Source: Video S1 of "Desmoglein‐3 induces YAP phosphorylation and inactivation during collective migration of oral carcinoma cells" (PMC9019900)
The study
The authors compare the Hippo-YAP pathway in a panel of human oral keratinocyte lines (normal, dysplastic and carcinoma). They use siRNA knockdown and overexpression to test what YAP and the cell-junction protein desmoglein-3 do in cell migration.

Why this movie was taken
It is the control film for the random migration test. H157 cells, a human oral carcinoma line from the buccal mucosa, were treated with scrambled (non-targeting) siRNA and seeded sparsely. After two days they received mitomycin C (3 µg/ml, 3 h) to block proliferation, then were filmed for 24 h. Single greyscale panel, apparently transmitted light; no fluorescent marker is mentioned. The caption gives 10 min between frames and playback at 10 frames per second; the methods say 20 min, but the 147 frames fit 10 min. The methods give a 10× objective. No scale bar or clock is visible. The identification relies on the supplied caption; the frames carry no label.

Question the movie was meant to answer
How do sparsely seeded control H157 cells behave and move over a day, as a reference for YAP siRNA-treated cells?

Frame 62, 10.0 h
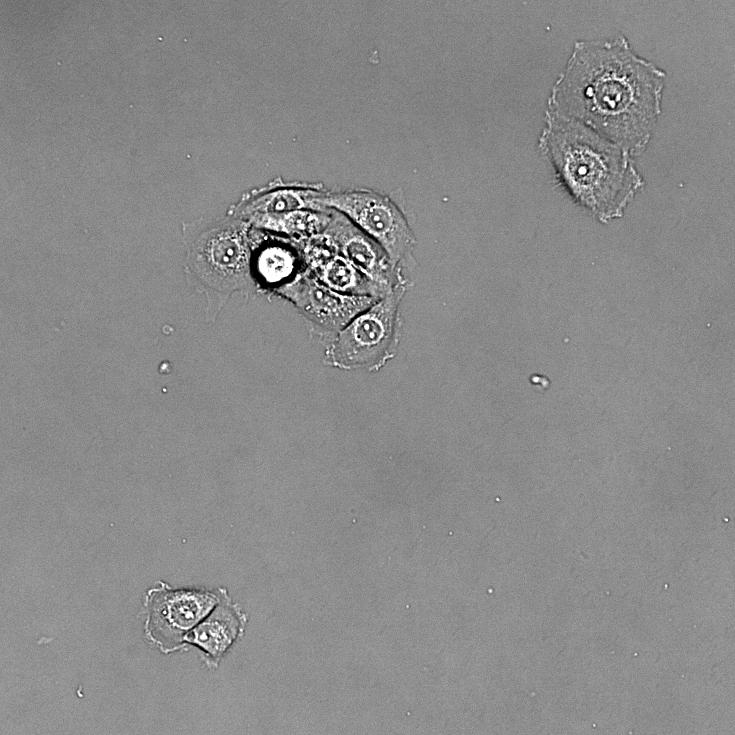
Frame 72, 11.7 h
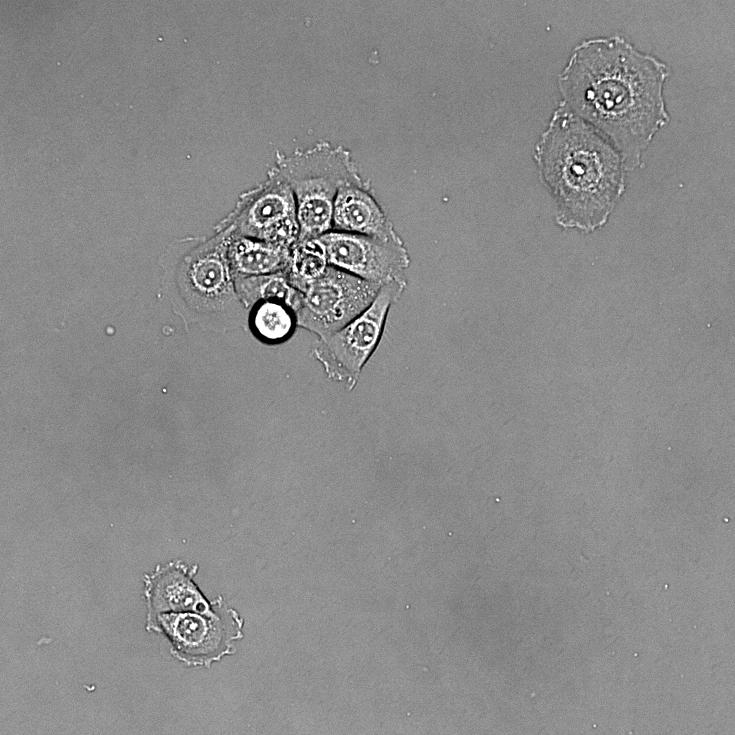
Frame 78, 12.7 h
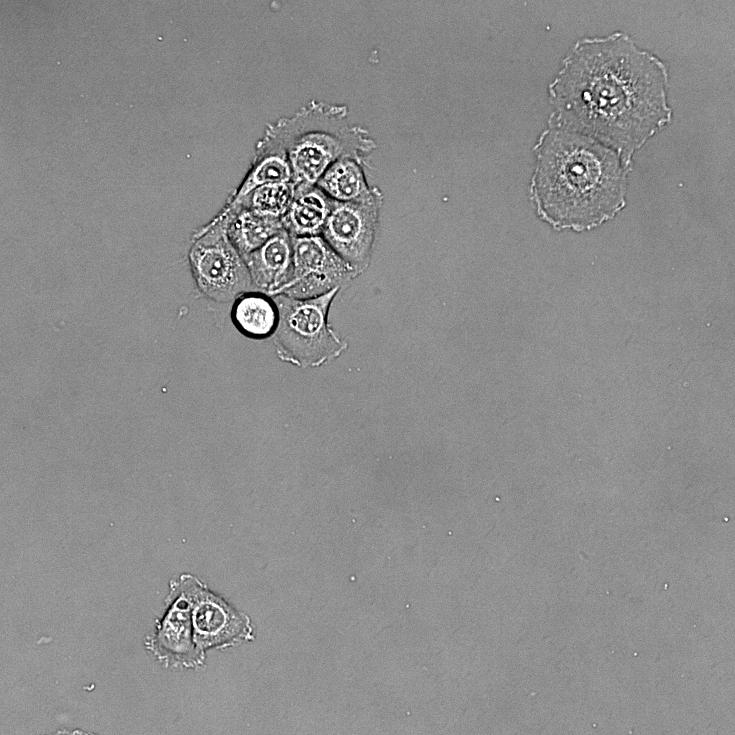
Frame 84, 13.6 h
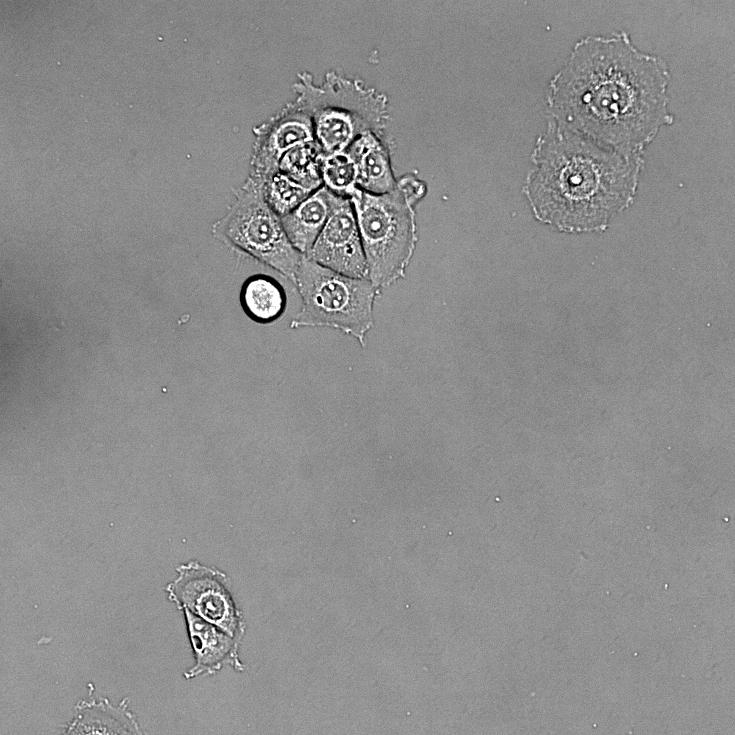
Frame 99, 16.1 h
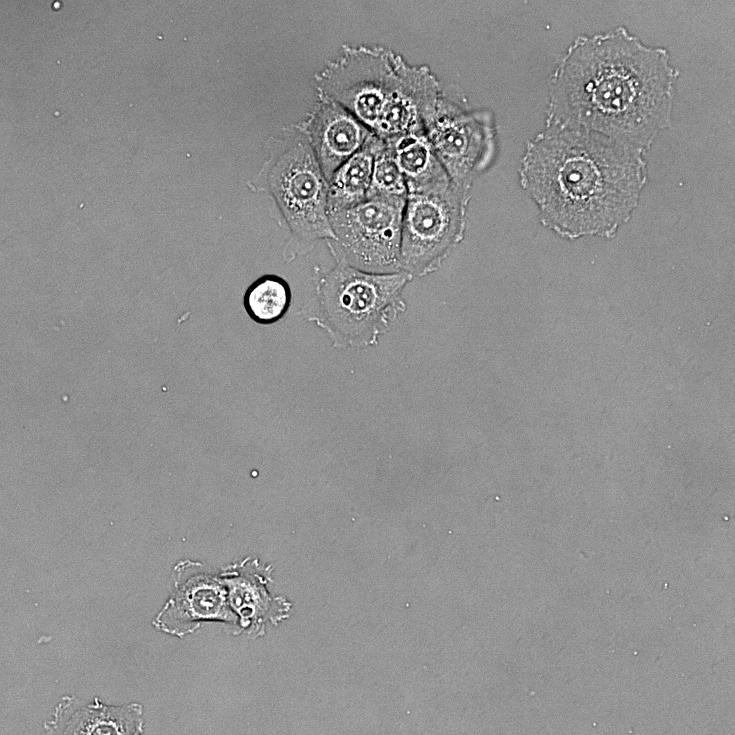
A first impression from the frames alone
A front cell arises from inside the island and holds a lamella for hours while neighbouring lamellae last minutes. Seen: an inner cell moves between two upper marginal cells at about 10-11.2 h. A broad lamella then persists at that front until it leaves view, while lamellae elsewhere spread and collapse within tens of minutes. The island advances behind it. Inference: gaining a free edge may have switched this cell into a stable front-polarised state, or it was already different and intercalated because of that. An earlier marginal cell in a leader-like position failed to keep its lamella, so an edge position alone seems insufficient. Who owns the lamella is inferred, since cells overlap there.

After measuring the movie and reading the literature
Inner cell surfaces and keeps a front lamella
In one small island of mouth-cancer cells, one cell squeezed out from the middle to the edge and had a broad crawling sheet in front of it for about nine hours, but both cells of a separate pair in the same dish also kept broad sheets for hours, and of four inner cells seen to surface in three films only this one led with a distinct lasting sheet.

No test here can show cause, ownership or leadership: that needs reporters, membrane mosaics and ablation, and there is one unlabelled cell.

What is seen is real. In an island of about a dozen H157 cells, a cell from the crowded middle (N) moves up between two edge cells at 10-11 h, and a lamella spreads in front of it at frame 68. At frames 70-74 junctions on both sides of N lead to the lamella's base. Before frame 62 its nucleus cannot be followed, and it may already have touched the edge.

The free edge stayed at least 50 px beyond N's nucleus in all 57 frames from 70 to 126, or 9.4 h. At frames 70-92 none of five other tracked edge cells did so; their longest runs were 0.2-1.3 h. Within this island, until about 15 h, N is the exception.

The wider contrast fails. In a separate pair in the same field, one cell met the same mark in every frame where it was detected, and the other did so after frame 93. They never surfaced. They also have more free edge, so the comparison is imperfect.

The front is not one unchanging state. At 14.6 h it shrinks to a ruffled rim; a second inner cell then comes up beside N, and by 22 h a junction divides the front between them.

Whether the island follows is unresolved. For: N moved up first, the others later, and upward speed rose from 1.4 to 20.8 px/h as the lamella formed. Against: the island moved up at 27.2 px/h before any lamella, and stalled for over three hours with one spread.

Counting N and its later companion, I saw four inner cells surface in three films, two of them in H413 films with control and YAP siRNA. Only N had a distinct lasting lamella; the H413 cases were judged by eye. The other H157 film has groups too small to have an inside.

The simplest account is neighbour exchange followed by spreading into free space. It does not explain why N outdid its edge neighbours, so a switch on arrival or a prior difference stays possible. A review already proposes that cells reaching a front gain leader traits there, and large-lamella leaders at epithelial margins are known. The source figures showing random migration (Fig. 2C, Fig. S7B) plot only tracks, distance and speed, and the text passages checked say no more. What remains new is one example. Measuring lamella lifetime before and after surfacing, over many islands, would test it.

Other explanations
1. Surfacing switched N into a stable leader state that draws the island: about 17%. For: N moved up first at 66-72 and was most forward afterwards; centroid speed rose from 1.4 to 20.8 px/h as the lamella appeared. Against: the island moved up faster (27.2) before any lamella and stalled at 92-112 with one; 3 of 4 surfacing events gave no distinct leader. No ablation.
2. N was already different and surfaced because of it: about 15%. For: it exceeded 5 of 5 edge neighbours. Against: G and two H413 cells also surface; no visible mark beforehand, though N cannot be followed before frame 62. No reporter.
3. Composite lamella with several owners: about 5% as a full account, but a likely contributor after about 15 h. For: S under the skirt, lobes from about 101, N/G junction at 134-147. Against: N's nucleus stays at the base throughout and junctions bracket it alone at 70-74. No mosaic label.
4. Imaging or processing artefact: about 1%.

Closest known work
PMC5664975 (opened in passages; review, nearest): cephalic neural crest cells intermingle about every 50 min, 5% keep the front position, front ablation does not alter migration, and a cell gaining a free edge may acquire leader traits as a consequence. Same idea as the first reader's; differs in being neural crest in vivo.
PMC6110746 (opened in passages): large-lamellipodium leaders at MDCK margins are preceded by raised traction and stress in cells behind (force data also in HaCaT); pulled lamellipodia retract after about 60 min. Differs: the leaders described are at the margin, not surfaced from inside.
PMC7912252 (opened in passages): polarised MDA-MB-231 cells at a wound edge; no surfacing in those passages.
PMC2913244 (abstract opening only): contact inhibits protrusion and Rac1, which act at the free edge. PMC8784505 (abstract opening only): cryptic lamellipodia in MDCK.
What is left as new: one H157 example in a small carcinoma island.

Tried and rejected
Body-threshold lamella map: the threshold also caught the ruffled rim. First nucleus-to-edge pass: UR and R inflated by mis-tracking and debris; repeated with mask opening and hand anchors, though some debris spikes remain. First pair measurement discarded: both tracks fell on one cell. A whole-dish trend to wider lamellae is not claimed: from 70-92 to 93-126 medians rose for N, S, L, B and P2 but hardly for UR, R and P1. YAP dependence: not testable.

